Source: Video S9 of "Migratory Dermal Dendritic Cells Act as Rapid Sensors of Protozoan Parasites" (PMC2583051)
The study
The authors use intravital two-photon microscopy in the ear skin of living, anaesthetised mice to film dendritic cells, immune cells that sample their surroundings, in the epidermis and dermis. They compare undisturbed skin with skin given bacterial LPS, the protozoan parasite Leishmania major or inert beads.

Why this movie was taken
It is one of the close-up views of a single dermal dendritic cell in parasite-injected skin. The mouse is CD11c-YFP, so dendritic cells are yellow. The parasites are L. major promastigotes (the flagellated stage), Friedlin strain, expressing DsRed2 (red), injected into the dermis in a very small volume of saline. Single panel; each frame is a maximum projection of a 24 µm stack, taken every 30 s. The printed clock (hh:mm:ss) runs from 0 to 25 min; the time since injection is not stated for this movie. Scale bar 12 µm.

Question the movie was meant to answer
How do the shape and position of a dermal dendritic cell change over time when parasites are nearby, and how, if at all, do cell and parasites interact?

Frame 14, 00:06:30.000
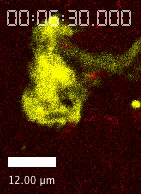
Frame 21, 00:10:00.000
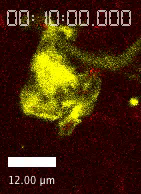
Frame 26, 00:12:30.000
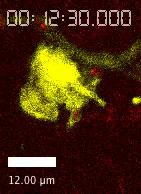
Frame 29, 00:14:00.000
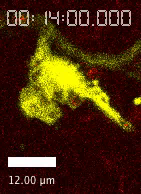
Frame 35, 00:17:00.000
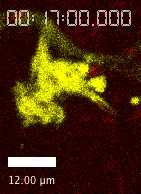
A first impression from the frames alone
The 'pursued' DsRed2 item may have left the cell's own veil before it was recaptured. Seen: weak DsRed2 lies within the veil's outline at 10:00 (possibly also at 7:30), at its margin at 11:00, outside at 12:00, and is surrounded by the long process's tip at 14:00. These positions fall roughly along one outward line that the process later follows. Inference: the item may have been held in or under the veil and then escaped, been pushed out or been expelled, so the process would be recovering lost prey rather than finding a passing parasite. If so, contact before escape could explain the accurate direction. Passage of an extracellular parasite above or below the thin veil would look the same. The link between 10:00 and 11:00 is weak, because I see no clear spot at 10:30.

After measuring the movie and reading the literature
Parasite sat at the cell's edge before pursuit
In this one filmed pursuit, the red parasite that a skin dendritic cell chases appeared at the edge of the cell's thin veil for about a minute beforehand, but the pixels do not show that it had been inside the veil and escaped; one sister movie holds a stronger, still unproven, case of that kind.

Was the parasite chased by this dendritic cell new prey, or prey it had just lost? The decisive tests, depth and an outside-only label, cannot be run on a projection. The one test that could be run, for red inside the veil beforehand, came out against loss.

The display matters first. Yellow cytoplasm hides red: in bright cell pixels red simply equals green, so faint red in a thin veil may only mean that the veil is thin. I scored red against pixels of equal green. The 12:00 spot, transplanted into the veil, was recovered at every dim site but at only about half of bright sites under the stricter blending rule.

The later half of the observation is sound, for one event. A compact spot lies at the veil margin at 11:00 and 11:30, outside at 12:00, ahead of the process tip at 13:00 and within it at 14:00. The process starts from that margin after 12:00 and advances at about 5.8 µm/min. I drew the line by eye, so straightness is description only.

The earlier half fails. The 10:00 patch is near the strength of stray blobs, is darker in absolute red than the adjoining veil, and sits at a slit already dim a minute earlier; it is, however, in the top 1% for that veil. At 10:30 a faint spot lies just outside the veil, at about the 99th percentile of background, chosen after the fact. Escape is not excluded, since a dimmer item or one behind bright cytoplasm could be missed.

Two other movies frame this. In the bead movie a bead that shifts about 1.4 µm 'leaves' the outline because the cell withdraws: exit in projection is cheap. In S8 red appears at a lobe, is ringed by it for about two minutes, vanishes as red appears at the lobe tip, and is chased. Yet a neighbouring spot dims at the same time, so the source is not certain. Apparent exit before pursuit is thus 1 of 2 events; being at the edge before pursuit, 2 of 2.

The authors have most of this. They write that contact occasionally precedes extension, citing both videos, and Fig 6A arrows the S8 parasite beside, within and outside the lobe. For S9 their panels jump from 2h06 to 2h18. No passage I read mentions escape or recapture, and my searches found expulsion and cell-to-cell transfer but no recapture by the same cell.

Verdict: position at the margin before pursuit is seen; contact is likely and already reported; escape from the veil in S9 is unlikely; cause is untested. The original z-stacks, especially of S8, would decide.

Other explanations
(1) Prey held in or under the veil escaped and was recovered (first reader), ~15% for S9. For: the first secure detection is at the margin, half overlapped by YFP; motion is then outward; S8 has a similar sequence; red under bright cytoplasm is masked. Against: the 10:00 patch is near noise level and partly a thin slit in YFP; no red in the dim veil at 10:30; a faint spot outside at 10:30.
(2) Passage above or below the veil without contact until pursuit, ~20%. For: in S11 a bead under the outline (R-G 34-67) turns bright (~230) and ends up to 5.6 µm outside, while it shifts only ~1.4 µm, because the cell withdraws. Against as a full account: here the item itself moves ~8 µm while the veil edge is steady to 12:00.
(3) Item shed from the larger parasite above, or noise, ~5%. For: that parasite's signal dips at 11:00-11:30 (901, 330). Against: it dips also at 7:30 (463) and recovers; noise does not give z 10-11 on the path a process follows.

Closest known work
PMC2583051 (source, opened): nearest. Same events; reports contact before extension and plots S8 beside-within-outside-chased. Left over: the word and claim of escape and recapture, which S9 does not support, and the margin stage of S9 (10:30-11:30) that the figure leaves out.
PMC3430864 (opened): cultured macrophages expel Candida without lysis, and an exposed hyphal tip is later taken by another macrophage; differs in organism, in vitro, ~40 min, no pursuit by the same cell.
PMC10443809 (opened, passages): L. major passes cell to cell in skin without detectable extracellular state; cites L. major release by exocytosis; established infection, not promastigote uptake.
PMC8302578 (opened, passages): neutrophils and L. major in skin; cites 'Trojan rabbit' escape from apoptotic neutrophils.
PMC4857439 (opened, passages): review; nothing found on recapture.
PMC12402336 (abstract only): dendrite-like macrophage pseudopods widen the search radius for bacteria; no escape step.

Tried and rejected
Raw red minus green: biased by YFP masking, replaced by green-matched residuals. A 12:30 position: confounded with the static red band. Linking the 10:00 patch to the track: it needs ~3.5 µm in 1 min, then a near-stop. First reading of S8, that the chased item was the outside spot near (126,110): made less likely, not excluded, because that spot is still seen at frame 16 (z 15), weakly at 17 (z 5.6) and at 18 (z 11) beside the chased item. Checks failed with code errors and give no evidence.

